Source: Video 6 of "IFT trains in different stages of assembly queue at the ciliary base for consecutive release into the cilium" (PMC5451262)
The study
The authors image fluorescently tagged intraflagellar transport (IFT) proteins in live Chlamydomonas reinhardtii, often combined with local laser bleaching, to study how IFT trains are put together. IFT trains are large protein assemblies that motors carry along the flagellum: outward (anterograde) from base to tip, and back (retrograde) to the cell body. IFT proteins also collect in a pool around each of the two flagella-bearing basal bodies.

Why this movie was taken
It is part of a spatial analysis of the pool and the flagellum. The cells express IFT54, an IFT-B protein, tagged with the fluorescent protein NG (label: IFT54-NG) in a flagella-less ift54 mutant that the construct rescues. Grey signal shows tagged IFT54. TIRF microscopy. Top (A): focus at the basal bodies, with the two pools in the centre. Bottom (B): focus on a flagellum. Acquired at 10 fps, played at 2x speed; clock mm:ss, 00:00 to 00:27. No scale bar.

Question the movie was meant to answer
How is the IFT54 signal distributed within the pools and across the flagellum, and how does it behave over time?

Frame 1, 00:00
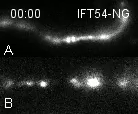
Chlamydomonas builds and maintains its two flagella by IFT. IFT54 is an IFT-B subunit, and from other work IFT-B binds cargo such as tubulin and joins IFT-A and motors in trains. Kinesin-2 hauls these trains to the tip, where they are remodelled, and dynein carries them back to the cell body. Because the untagged mutant has no flagella, the flagella seen here depend on IFT54-NG, so the signal reports working protein. The movie asks how that protein is arranged within the basal-body pools and across the flagellum, and whether those arrangements persist or turn over.

At the start, the cell in A holds IFT54 at two closely spaced, bright pools, one per basal body, with a flagellum running away from each. Both flagella carry weaker, uneven IFT54 signal with brighter patches, as expected if the protein is packed into trains rather than spread evenly. In B, discrete IFT54 spots lie along the flagellum, separated by dim stretches; these are probably individual trains. A large, hazy mass lies on the same line, so it is probably a big train, or several close together, on a stretch of flagellum outside best focus. A single frame cannot reveal which spots are moving or in which direction, and brightness in TIRF also depends on how close each structure lies to the glass.

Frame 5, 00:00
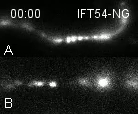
IFT trains are moving while the pools stay anchored. In A, the two IFT54 pools keep their positions at the basal bodies, while a spot farther along one flagellum shifts steadily outward and a fainter one on the other flagellum does the same. These are probably anterograde trains hauled by kinesin-2. Just outside one pool, a distinct spot brightens without clearly advancing. It may be a train gathering IFT54 or pausing before entry, though overlap with retrograde trains or a height change near the glass could look similar.

In B, the separate spots all travel the same way at similar speed, nearly keeping their spacing, as expected for successive trains driven by the same motor on doublet tracks. The large hazy mass travels with them, which confirms that it is part of this traffic, probably a large train on a flagellar stretch outside best focus. Because everything shifts together, sliding of the whole flagellum is not yet excluded.

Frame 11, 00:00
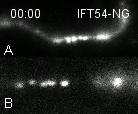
Trains keep moving outward in A, and one now seems to be leaving the pool region. Beside the pool where an earlier spot brightened in place, a spot edges steadily away from the basal body while signal remains, or is replaced, behind it. That fits a train being released into the flagellum after a pause or loading, though overlapping spots could mimic it. On the other flagellum, a spot travels farther outward over the same interval. The two pools hold position, as expected if they are docked at the basal bodies.

In B, every spot again advances the same way, but spacing is not strictly kept: the two rearmost draw apart and the hazy mass pulls slightly ahead. This favours independently driven trains over sliding of the whole flagellum. The rear trains sharpen as they advance while the hazy one dims, probably because the flagellum's height above the glass varies, so brightness cannot be read as train size.

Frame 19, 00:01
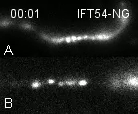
IFT trains in B run along separate lanes of the flagellum. All advance together, but the rearmost and the one ahead of it stay slightly offset across the flagellum, and when the rearmost reaches about where its neighbour had been, it does not shift onto that neighbour's path. Different microtubule doublets would explain this, though the offset is near the resolution limit. Spacing also loosens: the rear pair draws farther apart, and a merged cluster resolves into a small spot trailing a more diffuse patch. Independently driven trains would do this, which further weakens whole-flagellum sliding.

In A, both pools keep their positions and stay bright, while nearby IFT54 is rearranged. The patch beside one pool fades and spreads as an outer spot on that flagellum moves farther out; signal beyond the other pool also thins. Departing trains may carry protein away while the pools retain or replenish theirs, but crossing trains or height changes could contribute.

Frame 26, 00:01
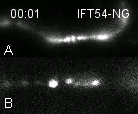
IFT trains keep running outward in B, but the leading one now advances less than the two behind it. The rear pair cover nearly equal distances and keep their sideways offset, which again fits separate doublet tracks. The leading train falls short and dims, and the hazy mass ahead fades toward the edge of view. Probably the flagellum tilts away from the glass there, so motion at constant motor speed looks foreshortened, although the train could really be slowing. Faint spots appear behind the rear train, suggesting that more trains are following.

In A, a train on one flagellum moves farther out and fades, while both IFT54 pools stay in place. The spots just outside one pool merge into a short streak with little net advance, which could mean trains gathering near the base or crossing there. Farther along that flagellum, IFT54 signal brightens in nearly the same place, probably from overlapping trains or closer contact with the glass.

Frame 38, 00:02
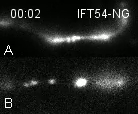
A large IFT train leaves one basal-body pool while IFT54 collects against the other. In A, a bright patch separates from one pool and moves steadily outward, leaving that pool in place but dimmer, as expected for release of an anterograde train. Beyond the second pool, a faint train runs on outward and the signal left behind tightens against the pool into one short streak. That slow inward shift is unlike transport by dynein, because trains farther out on the flagella cover much more ground in the same time. It is more probably IFT54 gathering at the base for a later train, although the last part of a return cannot be excluded.

In B, the bright train and the two fainter trains behind it advance nearly equal distances, consistent with a shared motor speed. The rear trains sharpen, while the second train from the front blurs before reaching where the leader had still been sharp. That argues against the fixed tilt I suggested; the distal flagellum is probably lifting from the glass. Train size therefore still cannot be read from brightness.

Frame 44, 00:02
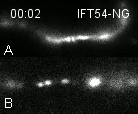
IFT is running both ways on one flagellum close to its base. In A, a bright patch moves off one pool, while a separate spot farther out on that flagellum moves steadily and more quickly toward it; the two meet as a single streak. They are probably an anterograde train leaving and a retrograde train returning. The movie cannot show whether they exchange material, and in other work anterograde and retrograde trains use the B- and A-tubules of the doublets, so they can pass [PMC11770126]. As the departing train clears, both pools stand out as compact, fixed spots. On the other flagellum, the large patch released earlier spreads outward and leaves the region near its pool dimmer, so that train is moving on.

In B, the four sharp trains advance almost equal distances, so this interval alone does not separate transport from sliding. However, the rear pair sharpens on entering the middle stretch, while signal at both ends stays hazy, as expected if only that stretch lies close to the glass. The hazy patch behind advances much less, perhaps because overlapping trains blur together there or because a train is only slowly getting under way.

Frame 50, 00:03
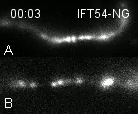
The outgoing and returning trains pass each other beside the pools. In A, the streak where they met tightens, then stretches into two spots: one carries on outward while the other lies closer to the base, as expected if they run on separate tracks, although the movie cannot exclude that they exchanged IFT54. The two central spots stay put. Trains leave from opposite sides of this pair, each into its own flagellum, so its members are probably the two pools. On the other flagellum, the large anterograde patch travels farther outward.

Trains keep moving outward in B, and more follow. The rear pair, the next train and the very bright one advance almost equally, while the hazy patch behind them resolves into two spots as it reaches the clearer stretch. That supports my earlier guess that overlapping or out-of-focus trains were blurred there. A faint signal beside the third train is too close to the noise to be called a returning train, and no spot in B can be followed back the other way.

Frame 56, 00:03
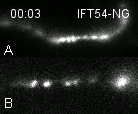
IFT54 is clearing from the gap beside the pool pair in A as part of it moves outward. The streak there resolves into a compact spot that edges steadily away from the pair toward the patch farther out, leaving only weaker signal behind. This is probably an anterograde train separating from material near the base. On the opposite flagellum a faint patch also moves outward, while signal close to the pair brightens on its outer side, perhaps from a returning train or one being loaded. The pair itself holds position, consistent with anchored pools.

In B, all trains advance nearly equal distances, consistent with a shared motor speed. The rear two sharpen and brighten on entering the middle stretch, while those leaving it dim, again pointing to flagellar height. Yet the large train stays brightest even beyond that stretch, so I was too strict about brightness: it probably carries more IFT54, or is several closely packed trains.

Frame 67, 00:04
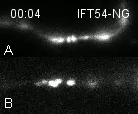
Trains move away from the basal region on both sides in A while the central pair of IFT54 spots stays fixed. The bright patch that abutted one side of the pair shifts slightly outward and lengthens, opening a clear gap. On the other side, a small spot edges away from the pair, and the two patches beyond it blend into one broad patch. Farther out on the first flagellum, a train travels much farther in the same time, so IFT54 near the base moves slowly by comparison. Trains there may pause or still be loading before entry, though crossing traffic could mask faster motion. IFT54 leaves the pair in opposite directions, one stream into each flagellum, as expected if its members are the two docked pools.

In B, anterograde transport continues as the large train leaves view. The train behind the compact one resolves into two oblique, overlapping parts, probably closely spaced trains on neighbouring doublets, and falls slightly farther behind it. Weaker IFT54 signal follows, sharpening on entering the middle stretch.

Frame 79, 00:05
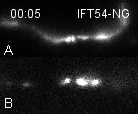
IFT54 appears to return to the basal region on one flagellum while it leaves on the other. In A, the patch next to the central pair thins from its outer side, and its inner part creeps toward the pair until the two join, leaving that stretch dim. This is probably a retrograde delivery, so my suggestion that this patch was a train awaiting departure looks weaker, though unequal fading could mimic inward motion. On the opposite flagellum, a small spot edges out into the broad patch, and another then emerges beside the pair and follows it, as expected for successive releases. The pair stays fixed throughout.

In B, the large train nearly keeps its distance from the compact one ahead but pulls away from the weaker one behind. Lifting of the flagellum could foreshorten the rear stretch, but train speeds may also differ slightly. The leading hazy trains fade, while a new small train sharpens well behind and advances.

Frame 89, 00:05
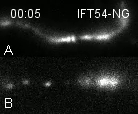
IFT54 leaves the basal region on one flagellum and gathers near its base on the other. In A, a compact spot brightens beside the central pair and slips outward into the neighbouring streak, widening the gap behind it, while the broad patch beyond spreads lengthwise. This is probably another release. IFT54 keeps reappearing at this site and leaving it, so it is probably a staging point just outside the adjacent pool. Across the pair, the diffuse patch retreats at its outer edge while signal brightens against the other pool. This could be retrograde delivery, or a new train being loaded there. The pair itself stays put.

In B, the large train and the compact one ahead first separate cleanly, then keep nearly constant spacing until both blur, consistent with a shared motor speed. Behind a long gap, three small trains sharpen and advance with slight sideways offsets, so train release is irregular and train size probably varies.

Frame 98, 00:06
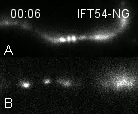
IFT54 condenses at the base of one flagellum while the other takes outgoing material. In A, the streak beside the central pair tightens into a compact third spot, which begins to draw away from the pool as the signal farther out weakens. The outward shift favours a new train being assembled there, possibly from IFT54 that has just returned. Across the pair, the spot slips outward into the broad patch and only a weak spot reappears behind, so less IFT54 is left at that site than after the last release. The broad patch itself hardly moves, so it is probably a place where trains overlap or lie close to the glass, rather than one train spreading.

In B, anterograde transport continues. The rear train lags at first, then matches the middle one and sharpens, while their sideways offset persists, as separate doublets would allow. The front train broadens, probably from lifting or from overlap with a faint signal just ahead. The large train keeps advancing but blurs, its trailing partner fading into haze.

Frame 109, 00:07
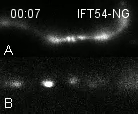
IFT54 moves away from the basal region on both flagella in A. The third spot beside the central pair shifts slowly outward and spreads into a diffuse patch, leaving weaker signal behind. This supports the reading of that spot as a train being staged for departure, although the movie cannot show where its material came from. Across the pair, a weak streak becomes a compact new spot as the nearer member of the pair dims, probably because IFT54 passes from this pool into another train.

In B, anterograde trains advance, but the rear one falls behind the middle one, so they are not strictly speed-matched. The rear train is much brighter where the middle train had just been small and faint. Comparing them at the same place largely removes the effect of flagellar height, so the rear train probably carries more IFT54, or is several packed trains. Another train follows as the large one fades out at the edge of view.

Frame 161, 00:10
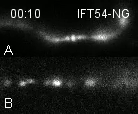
A crowded burst of anterograde trains passes along the flagellum in B. Behind the bright leading train comes a cluster that resolves into at least two large and two smaller IFT54 spots, followed by more trains at closer intervals than before. All cover similar distances between moments, and neither the large trains nor the small ones outrun the others, so cargo load does not obviously set motor speed here. Some form oblique pairs that stay offset as they advance, again fitting separate doublets. Release therefore probably comes in bursts, upstream of steady transport.

In A, both pools release trains and both flagella bring IFT54 back. At one recurrent site a spot clears outward, a new one condenses, then it clears too, and the nearby pool dips only slightly. On the opposite side, a bright spot leaves its pool at about 00:08, and that pool loses roughly a sixth of its signal while its neighbour holds steady. That is what a handoff from pool to train would look like, although overlapping signal could contribute. Returning IFT54 then moves inward on the same flagellum, crossing the outgoing traffic.

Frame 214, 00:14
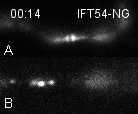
Trains in B keep reaching the flagellum in groups, with quieter gaps between them. A very bright train with a small offset companion leads, three more spots follow at nearly constant spacing, and after a nearly empty stretch another cluster enters, again a bright train flanked by weaker ones. All move outward at similar rates whatever their brightness, but several first creep for up to a second at the near end of the view. They may be starting out from the base, or the flagellum may slope steeply there. Passing the same middle stretch, trains still differ greatly in signal, so IFT54 content per train probably varies.

In A, IFT54 flows back to the base. Faint spots run inward on both flagella, covering ground faster than most outgoing trains, as expected for dynein-driven retrograde IFT. Both pools stay fixed and regain some signal while the flagella beside them dim. Returns outpacing departures could do this, although lighter traffic, bleaching or lifting from the glass also lowers flagellar signal. The third site thins almost completely and then returns as a weak streak, as staging outside a pool would allow.

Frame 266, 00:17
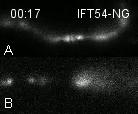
The pool next to the recurrent third site is releasing trains. In A, a small spot clears the central pair, edges outward slowly, then speeds up and runs through the broad patch, which brightens and extends along the flagellum. A second, brighter spot then stands at the departure site while the adjacent pool loses more than a third of its signal. The other pool changes little, so a shared change in height or bleaching does not explain this, and a handoff of IFT54 to the train is likely. When quiet, each pool looks like a short bar across the flagellar axis, as a ring of docked IFT54 viewed from the side might. On the opposite flagellum, one train returns while another leaves its pool and runs far outward. Distal signal recovers as it passes, so bleaching alone does not explain the earlier weakening.

In B, another burst passes: three bright, oblique trains advance together, the rear one fusing from two spots, probably neighbours on adjacent doublets. After a near-empty gap, a weak pair and a brighter train follow, again creeping near the edge of view before gaining speed. Release remains irregular in timing and IFT54 content.

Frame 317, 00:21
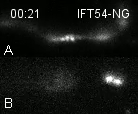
IFT54 leaves one pool again, and that pool slowly recovers its signal. In A, the bright spot beside the central pair moves out and merges into the broad patch. A weaker spot then appears at the same site and clears outward. The neighbouring pool stays dim for more than a second, then regains about half of the lost signal over the next two, while the other pool changes little. This fits transfer of IFT54 into trains followed by refilling, though overlap with neighbouring signal could exaggerate it. On the opposite flagellum, a third spot grows outward from the other pool, more like a train being staged than one arriving.

In B, the rear train advances at near-constant speed, brightens, and resolves into two oblique spots, probably neighbouring trains on adjacent doublets. It brightens as the distal flagellum sharpens and the proximal stretch blurs, so this is not loading during transit. The flagellum apparently rocks relative to the glass, and my fixed well-focused middle stretch was too simple. Even so, the small pair ahead stays weak when equally sharp, supporting unequal IFT54 content.

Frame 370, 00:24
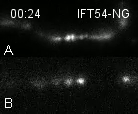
Both pools send out IFT54. In A, the third spot beside one pool moves outward and becomes a train that can be followed far along its flagellum; only a weaker remainder sinks back into the pool. At the recurrent site beside the other pool, a bright spot emerges at about 00:23, then two small spots bridge the gap to the broad patch. That pool loses almost a fifth of its signal as the spot leaves, while the other holds or brightens slightly, a second, smaller case of the handoff seen before. The spots creep at first and speed up farther out, and the train on the distal part of the opposite flagellum covers more distance between moments. The slow step probably lies near the base, before full motor-driven transport. Later, the patch beyond the first pool condenses into a compact spot.

In B, five anterograde trains file past with nearly constant spacing despite very unequal IFT54 signal. A small train keeps its sideways offset between two brighter neighbours, again consistent with separate doublets. After a gap, another cluster follows, its front train sharpening first, so traffic remains bursty.

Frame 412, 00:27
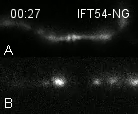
One pool keeps sending IFT54 into its flagellum in successive small releases. In A, the two spots bridging the gap reach the broad patch, where one lingers before moving on. A new spot then emerges beside the pool and creeps outward. At the very end, signal brightens against that pool as a faint spot arrives from farther out, so this last streak is at least partly a returning train. Both members of the pair persist as short bars, as expected of docked pools, though both are dimmer. On the other flagellum, traffic runs both ways: spots leave the pool while a clear train comes back from the distal part, so the signal strengthening farther out is probably its arrival.

In B, another file of trains moves outward at similar rates, followed after a gap by a very bright train with a weak one behind. The leading trains dissolve into broad haze, yet distinct spots reappear on that distal stretch moments later. The flagellum probably lifted and settled, rather than trains disassembling mid-shaft. The movie thus ends with persistent pools feeding irregular trains of unequal IFT54 content.

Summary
IFT54-NG, an IFT-B subunit, cycles between pools docked at the basal bodies and trains moving along the flagella. In A, two central IFT54 spots, one pool per basal body, hold position from 00:00 to 00:27, and trains leave from opposite sides of the pair, each into its own flagellum. Spots appear beside a pool, creep outward and then speed up (00:02, 00:05, 00:08, 00:15, 00:17, 00:23). Returning trains run inward on both flagella (00:02, 00:10-00:15, 00:25-00:27). On the flagellum where they are clearest they move about 1.3 to 1.6 times as fast as outgoing ones, close to the ratio of 3.0 to 2.1 µm/s reported for Chlamydomonas [PMC5662288]. All signal fades by roughly half over the movie, probably mainly from bleaching.

In B, about fifty traceable trains all travel one way, probably toward the tip, although neither base nor tip is identified. Returning trains are not detected there, though they are plain in A; they may be too dim or bleached. Traffic comes in bursts: a large train at 00:02-00:05, a crowded group at 00:08-00:10, and further groups separated by gaps until 00:27. Some blurring and brightening reflects the flagellum shifting height above the glass.

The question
The movie answers much of it. IFT54 is concentrated in two compact, persistent basal spots (A, 00:00, 00:05 and 00:27), sometimes resembling short bars across the flagellar axis, with changing signal just outside. A pool dims as its own train leaves, then refills, while trains also bring IFT54 back; how much is reused is not measured. Along the flagellum, IFT54 forms discrete moving trains of unequal brightness separated by dim stretches. Across it, trains run at slightly different sideways positions and keep that offset as they advance (B, clearest around 00:01-00:02 and 00:10), as separate doublets would allow. If these trains move at the published anterograde speed, the lanes lie roughly 0.1 to 0.2 µm apart, about the width of an axoneme. Arrangement inside each pool, and which doublets are used, remain near or below the resolution limit, and there is no scale bar.

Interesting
1. Trains with very different IFT54 signals move at nearly the same rate (spread about 7%, with no detectable relation to brightness) and arrive in bursts (00:05, 00:10, 00:27). Release may set train size and timing while kinesin-2 sets speed. I am confident about the speeds and irregular traffic, less about size, because height alters brightness. Calibrated single-molecule intensities and a uniform axonemal reference could test this.

2. IFT54 beside a pool first creeps outward at roughly half to two-thirds of the speed it reaches farther along (00:15, 00:17, 00:23). Trains may pause, assemble or pass a gate there. Confidence is moderate, since crossing traffic or a sloping flagellum can mimic slowness. Bleaching the flagellum and imaging emerging trains alongside transition-zone and kinesin-2 markers would help.

3. One pool loses more than a third of its signal as a bright spot leaves it, then partly refills over about three seconds (00:17-00:20); smaller dips accompany departures at 00:08 and 00:23. Each time the other pool changes little or brightens, which argues against a shared focus change or bleaching. This fits transfer into trains followed by refilling. Confidence is moderate, because overlapping spots affect the measurement. Bleaching a single pool and measuring its recovery against each release, with a basal-body reference marker, could test it.

